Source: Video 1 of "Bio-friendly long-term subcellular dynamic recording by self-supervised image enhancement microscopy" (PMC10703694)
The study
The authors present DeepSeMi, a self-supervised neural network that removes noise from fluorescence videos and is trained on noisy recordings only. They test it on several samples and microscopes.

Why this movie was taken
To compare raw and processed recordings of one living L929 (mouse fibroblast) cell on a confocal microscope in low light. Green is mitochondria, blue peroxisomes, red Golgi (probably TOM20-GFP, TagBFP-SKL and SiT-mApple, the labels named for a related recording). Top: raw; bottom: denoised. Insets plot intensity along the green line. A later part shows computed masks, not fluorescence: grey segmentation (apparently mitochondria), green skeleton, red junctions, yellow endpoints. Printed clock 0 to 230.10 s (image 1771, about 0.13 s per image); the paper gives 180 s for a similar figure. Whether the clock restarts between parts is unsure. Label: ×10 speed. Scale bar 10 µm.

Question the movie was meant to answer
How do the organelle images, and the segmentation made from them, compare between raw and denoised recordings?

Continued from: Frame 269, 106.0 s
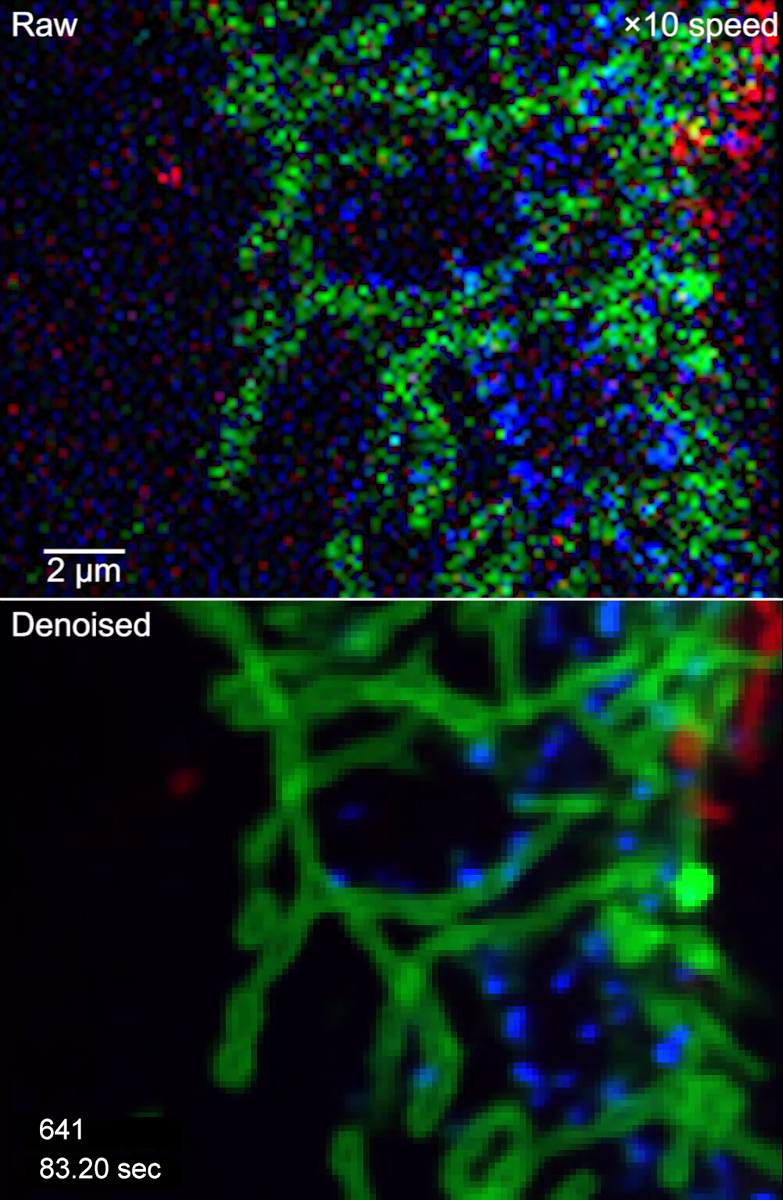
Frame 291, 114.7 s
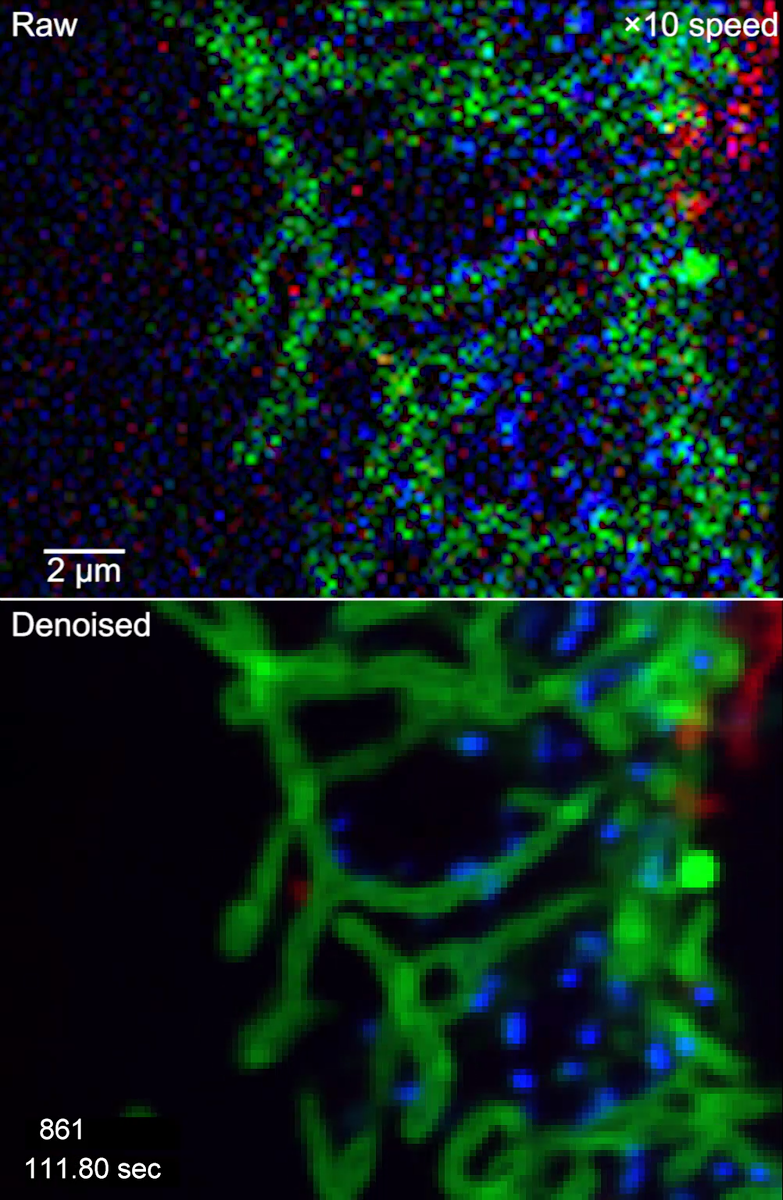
The network now loses one of its connections: the descending tubule separates from the main junction region between about 97 and 107 s, leaving a rounded free end. Fission at the attachment or slippage of overlapping tubules could do this; its earlier sliding, and a gap visible in raw, fit either. The branch at the arm's base survives. Near the fork below, the tubule leading toward the Golgi bends into a loop about 1 µm across by 111.8 s.

The curled small mitochondrion pulls off the long arm and now looks like the bulbous tip of the oblique tubule. Its long contact with the arm was therefore probably docking or overlap, and it may instead have joined the oblique tubule.

A Golgi-marker punctum outside the network leaves its place near 88 s, is caught midway in raw at about 90–91 s, and settles beside the main junction by 94 s. It covers about 4.3 µm at an average near 0.7 µm/s, a motor-like speed, so this is probably one carrier moving inward.

The upper mitochondrial tubule draws away from its peroxisome, arguing against a firm tether there.

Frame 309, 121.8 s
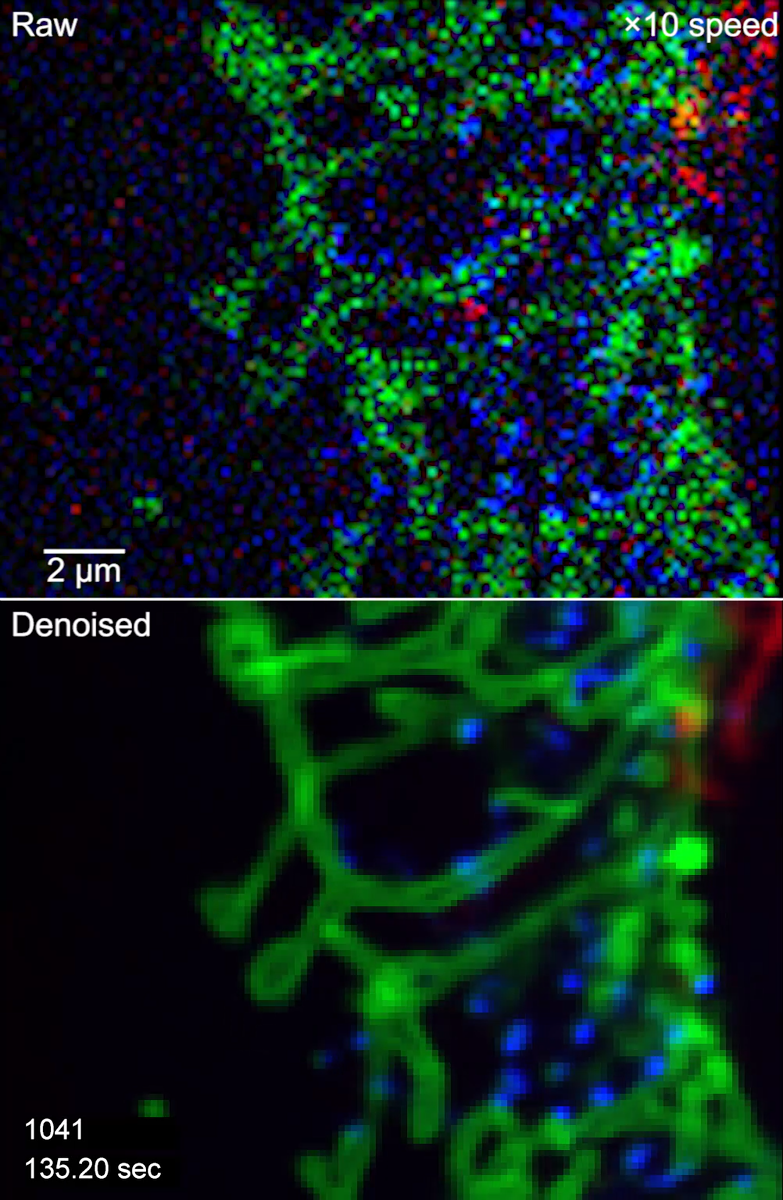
Mitochondrial connections prove reversible here. The descending tubule meets the main junction again by about 119.6 s and stays attached through 135.2 s, so its earlier separation was temporary. Refusion or renewed overlap could explain this. Near the fork, the small loop closes by 123.5 s as its tubule straightens toward the Golgi.

The oblique tubule's bulb looks detached around 115.7 s, then is joined by a thin stalk by 123.5 s. The neck was probably stretched too thin to detect, though fission and refusion are possible. From about 127 s the long arm retracts roughly 1.3 µm into a rounded end, and the outermost upper tubule also rounds up by 135.2 s. Loss of pulling followed by recoil would fit both. The upper inner tubule leaves the neighbouring band and ends in a hook.

The Golgi-marker punctum travels about 4 µm from the junction toward the Golgi, pausing midway. Raw signal at the pause and endpoint supports a stop-and-go, probably motor-driven carrier.

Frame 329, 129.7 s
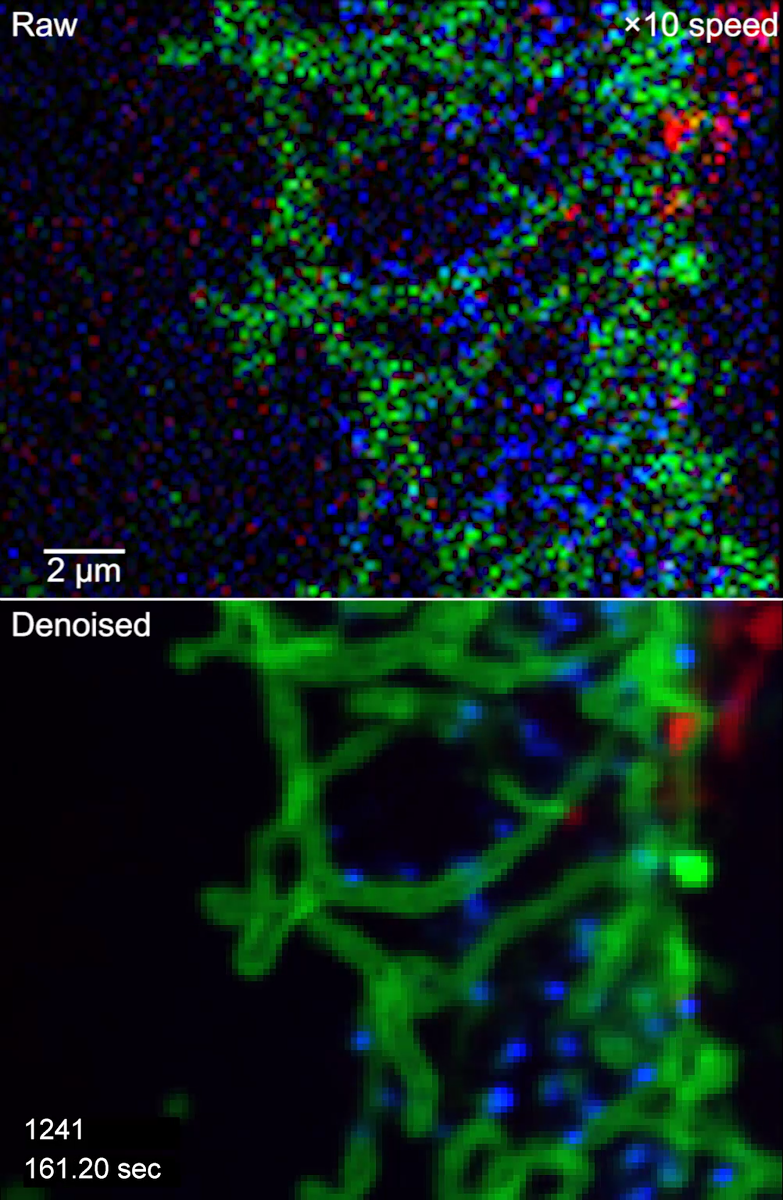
The outer mitochondria fold together again: the long arm and the oblique tubule's bulb stay apart until about 144 s, then converge and meet by 152 s, and by 161.2 s they enclose a gap under 1 µm wide. Renewed docking, overlap or fusion would all fit, given their earlier separation. The bulb's thin stalk thickens, supporting continuity over fission, and the descending tubule stays attached to the main junction. Above them, the rounded outermost tubule puts out a thin branch of about 1.5 µm from roughly 148 s, matched by raw grains. This reverses its rounding and probably reflects motor pulling.

The Golgi-marker punctum finishes its run: raw catches it partway at 136.5 and 137.8 s, then near the base of the hooked tubule at 139.1 s. It covers about 4 µm in under 4 s, at least 1 µm/s, which is fast even for a motor-driven carrier. It then stalls short of the Golgi through 161.2 s. The intermediate positions make one continuous carrier the likely reading. The hooked tubule only pivots, while the body near the Golgi stays round.

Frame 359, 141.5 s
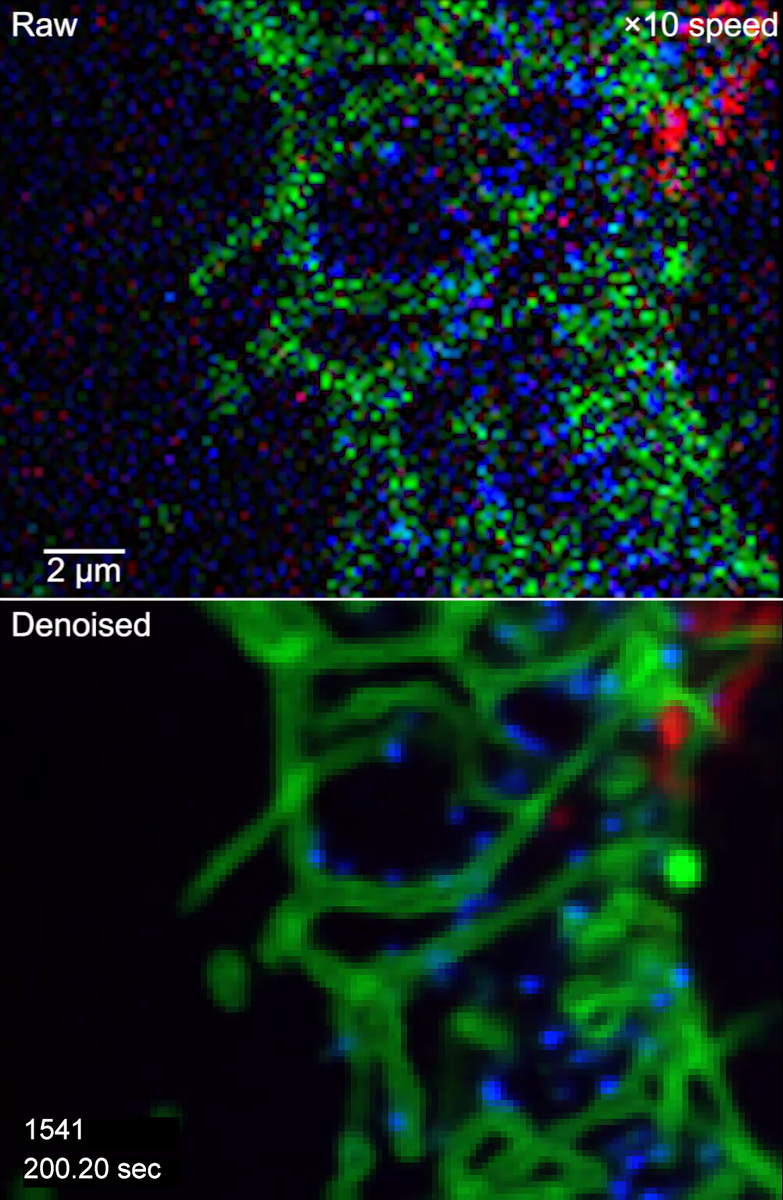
The outer network now opens and releases a small mitochondrion. The oblique tubule and long arm stay folded together until about 181 s; by 187 s the oblique tubule has swung outward with its bulb at the tip, while the arm is reduced to a stub at the main junction. By 194 s the bulb is off that tip and a rounded body touches the stub; by 200 s it lies free, about 1.5 µm long, as raw grains confirm. Fission at the neck or release of a docked mitochondrion would fit, as could pinching from the stub if the bulb instead merged into its tubule. The earlier stalk thickening therefore did not establish lasting continuity.

Farther in, the hooked tubule extends from about 187 s and meets an arching tubule above the enclosed space, through fusion or overlap. The Golgi-marker punctum barely moves, so it remains stalled, and the round body near the Golgi is unchanged.

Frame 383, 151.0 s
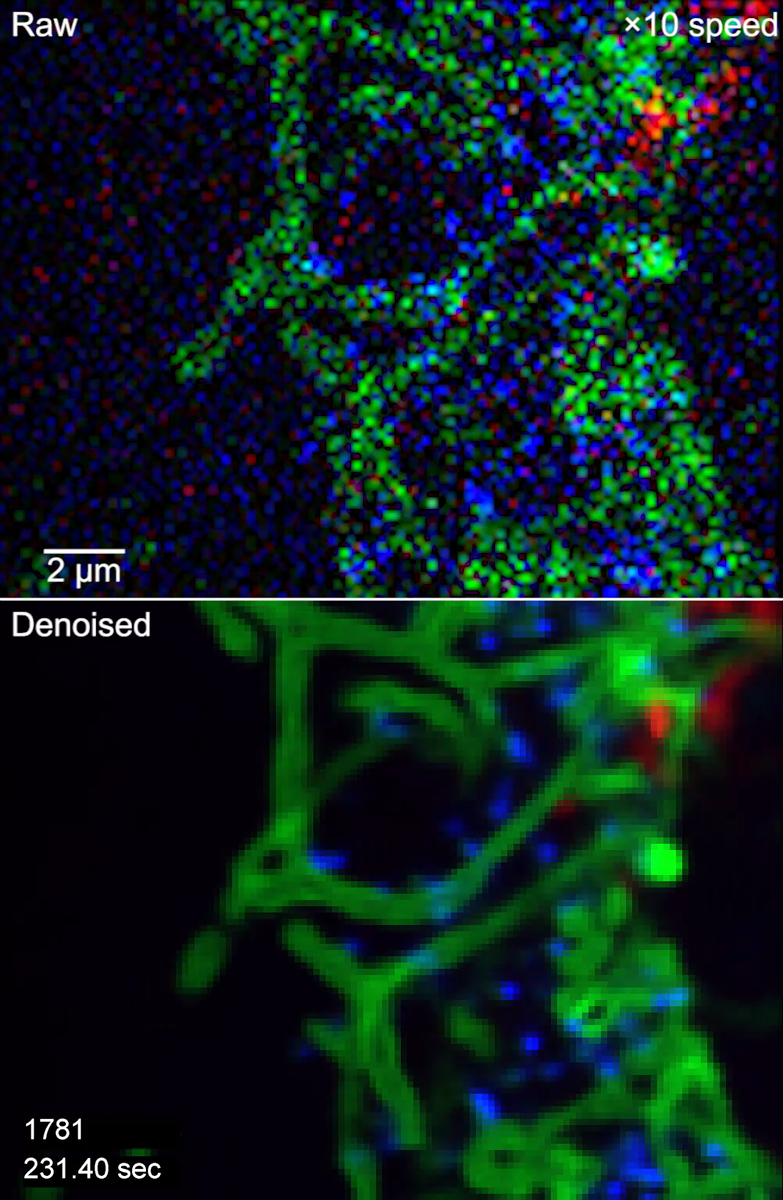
The free mitochondrion rejoins the oblique tubule, then nearly pinches off again. Between 210.6 and 215.8 s the tubule swings toward the main junction and reaches the small mitochondrion, which moves about 1 µm farther out. By 221 s they form one straight strand with a bulbous tip, followed by raw grains. From then the tip draws back nearly 2 µm, the shaft folds against the main junction, and by 231.4 s only a faint, narrow neck or gap remains. Outward motor pulling followed by recoil would fit; the repeated joining could be docking or a neck that thins below detection, and does not prove fusion.

As the strand straightens, the descending tubule leaves the main junction a second time, exposing a free end from 221 s onward. This makes that junction look like a weak or overlapping contact. The hooked tubule also loses its visible base on the inner tubule by about 211 s, through detachment or a focus change. The Golgi-marker punctum stays stalled, and the body near the Golgi remains round.

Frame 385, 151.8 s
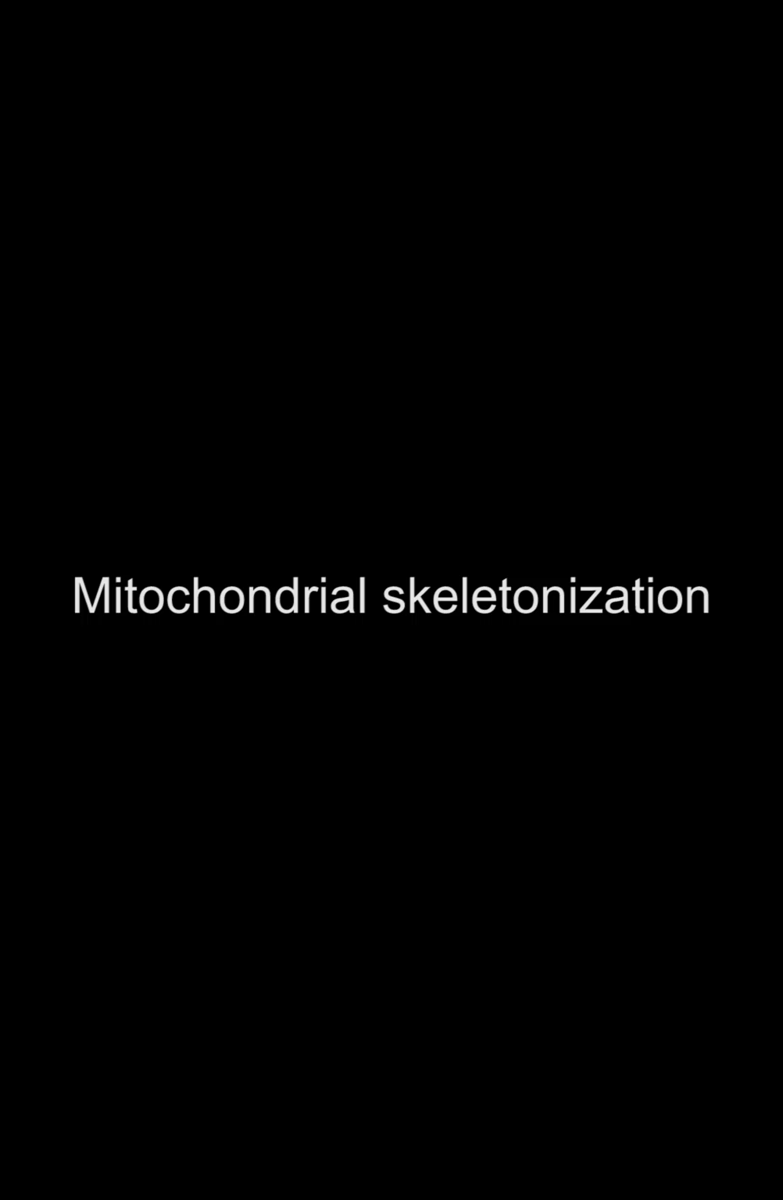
No mitochondrial behaviour can be read here: a title card announcing skeletonization replaces the cell, so the state at 231.4 s is the last one seen, with the small mitochondrion held by at most a faint neck and the descending tubule ending freely near the main junction.

The coming analysis should reduce each mitochondrion to a centreline with branch points and ends. In other cells, the balance of fusion and fission helps set how many of each a network has, so these counts can serve as a readout of connectivity. This network shows the limits: tubules that crossed or docked could be scored as junctions, and a neck thinned below detection as two new ends. A change in the skeleton will therefore report apparent connection, not proven fusion or fission, and noise that breaks a continuous tubule could mimic fragmentation.

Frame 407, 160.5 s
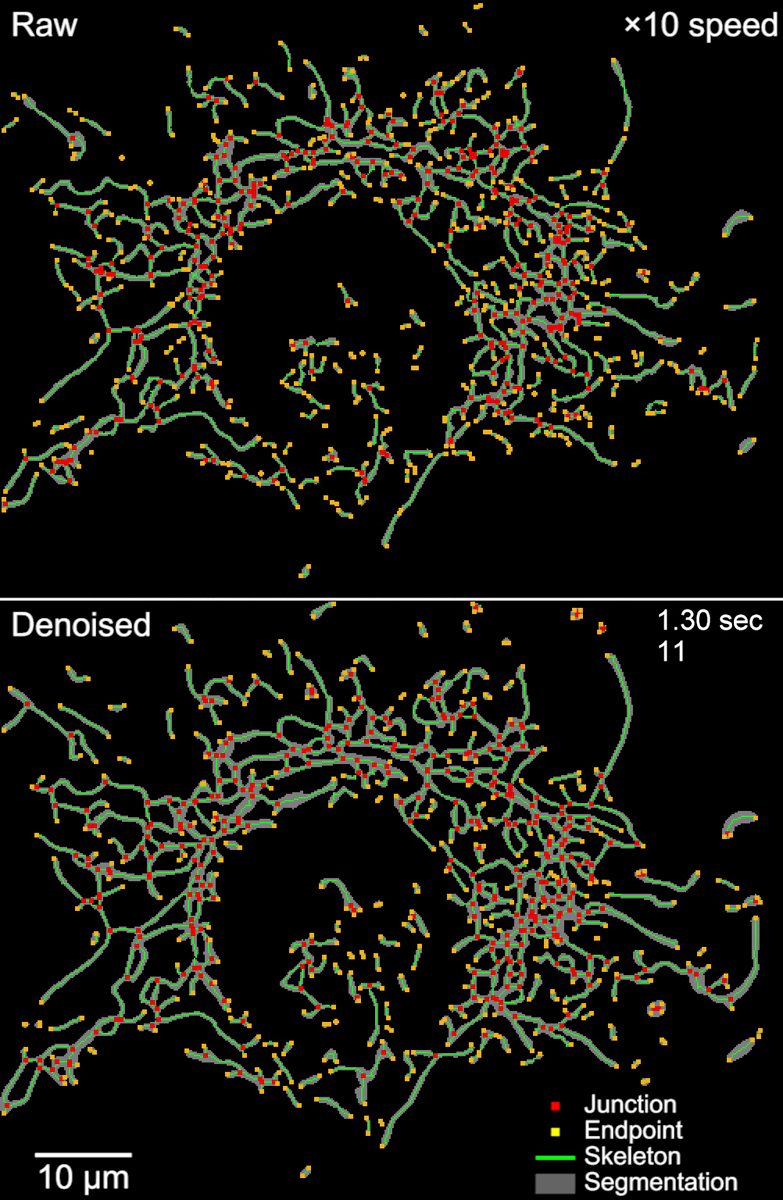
The mitochondria appear as a largely connected, branching network around the nucleus, with unbranched tubules reaching outward and short separate ones at the cell edge. This layout fits microtubules spreading mitochondria from the cell centre, and argues again against wholesale fragmentation. The clock reads 1.30 s at image 11, and the mask traces the mitochondria of the overview at that time, so this is an earlier state and not what followed the pinching at 231 s.

Raw and denoised masks describe the same moment, so their differences cannot be fission or fusion. The raw mask carries about a third more free ends and slightly fewer junctions. The outer bent tubule is continuous after denoising but broken into pieces in raw, and a hooked mitochondrion within the nuclear outline is reduced to a small fragment in raw. Noise thus mimics fragmentation, as anticipated.

Denoising does not settle true connectivity, however. Junctions crowd the dense region beside the nucleus, where overlapping tubules probably merge in the mask, and some small rounded mitochondria at the edge receive a junction with several ends, which is unlikely to be real branching.

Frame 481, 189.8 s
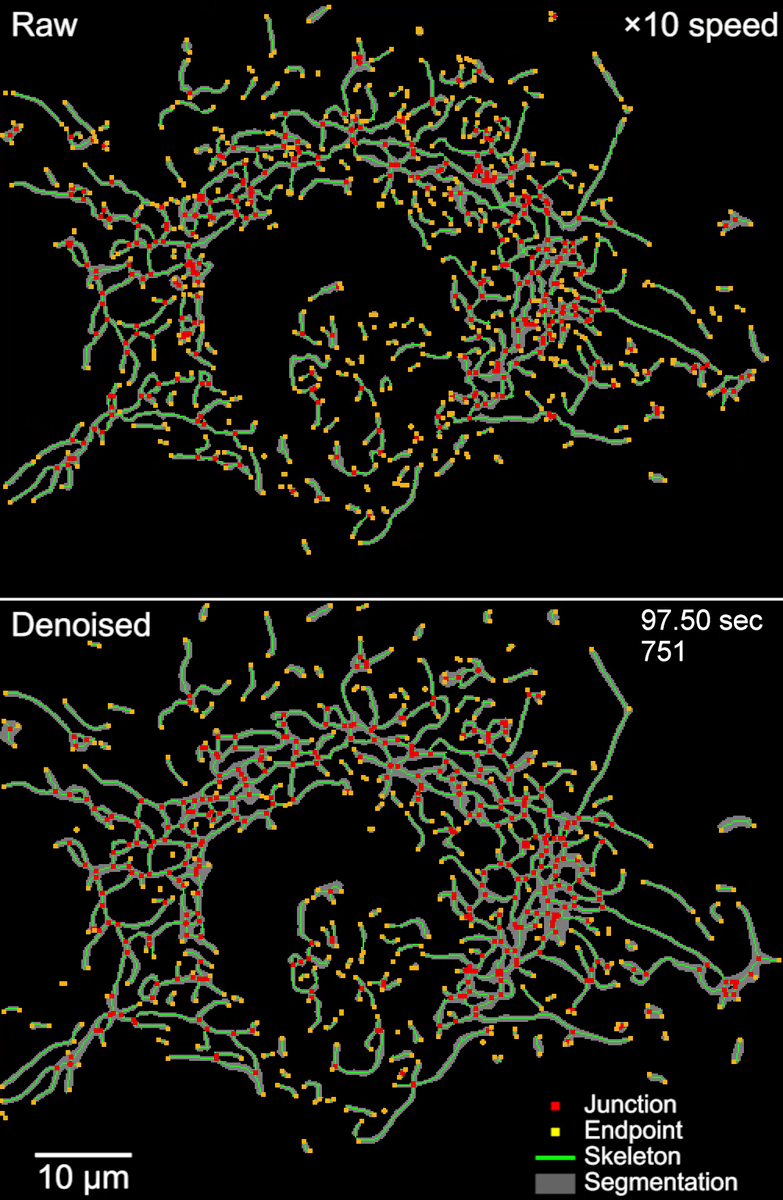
The mitochondria reshape individually while the perinuclear network persists. These masks trace the same recording as the overview, so the changes they share are not independent confirmation: the peripheral tubule is sharply kinked by about 38 s, an apparent hook stands below the nucleus by 82 s, and the thin tubule along the nuclear flank splits midway after about 66 s, leaving two facing pieces with free ends. The bridge at the cell edge also appears, as an outgoing tubule traced into the outer bent mitochondrion at 31 s and separate again later. The skeleton therefore records real partings as well as noise.

On the side opposite the Golgi crescent, a compact mitochondrial bundle splays by 65 s into free-ended tubules in both masks, so some of its apparent junctions were overlap. At the other edge, a long straight tubule now meets the outer bent mitochondrion, through fusion or contact; raw follows its course with breaks. Within the nuclear outline, the short hook repeatedly changes shape and finally appears joined to its neighbour, perhaps by turning or touching. Junctions in the densest region flicker between frames, so they cannot be counted as fusion and fission.

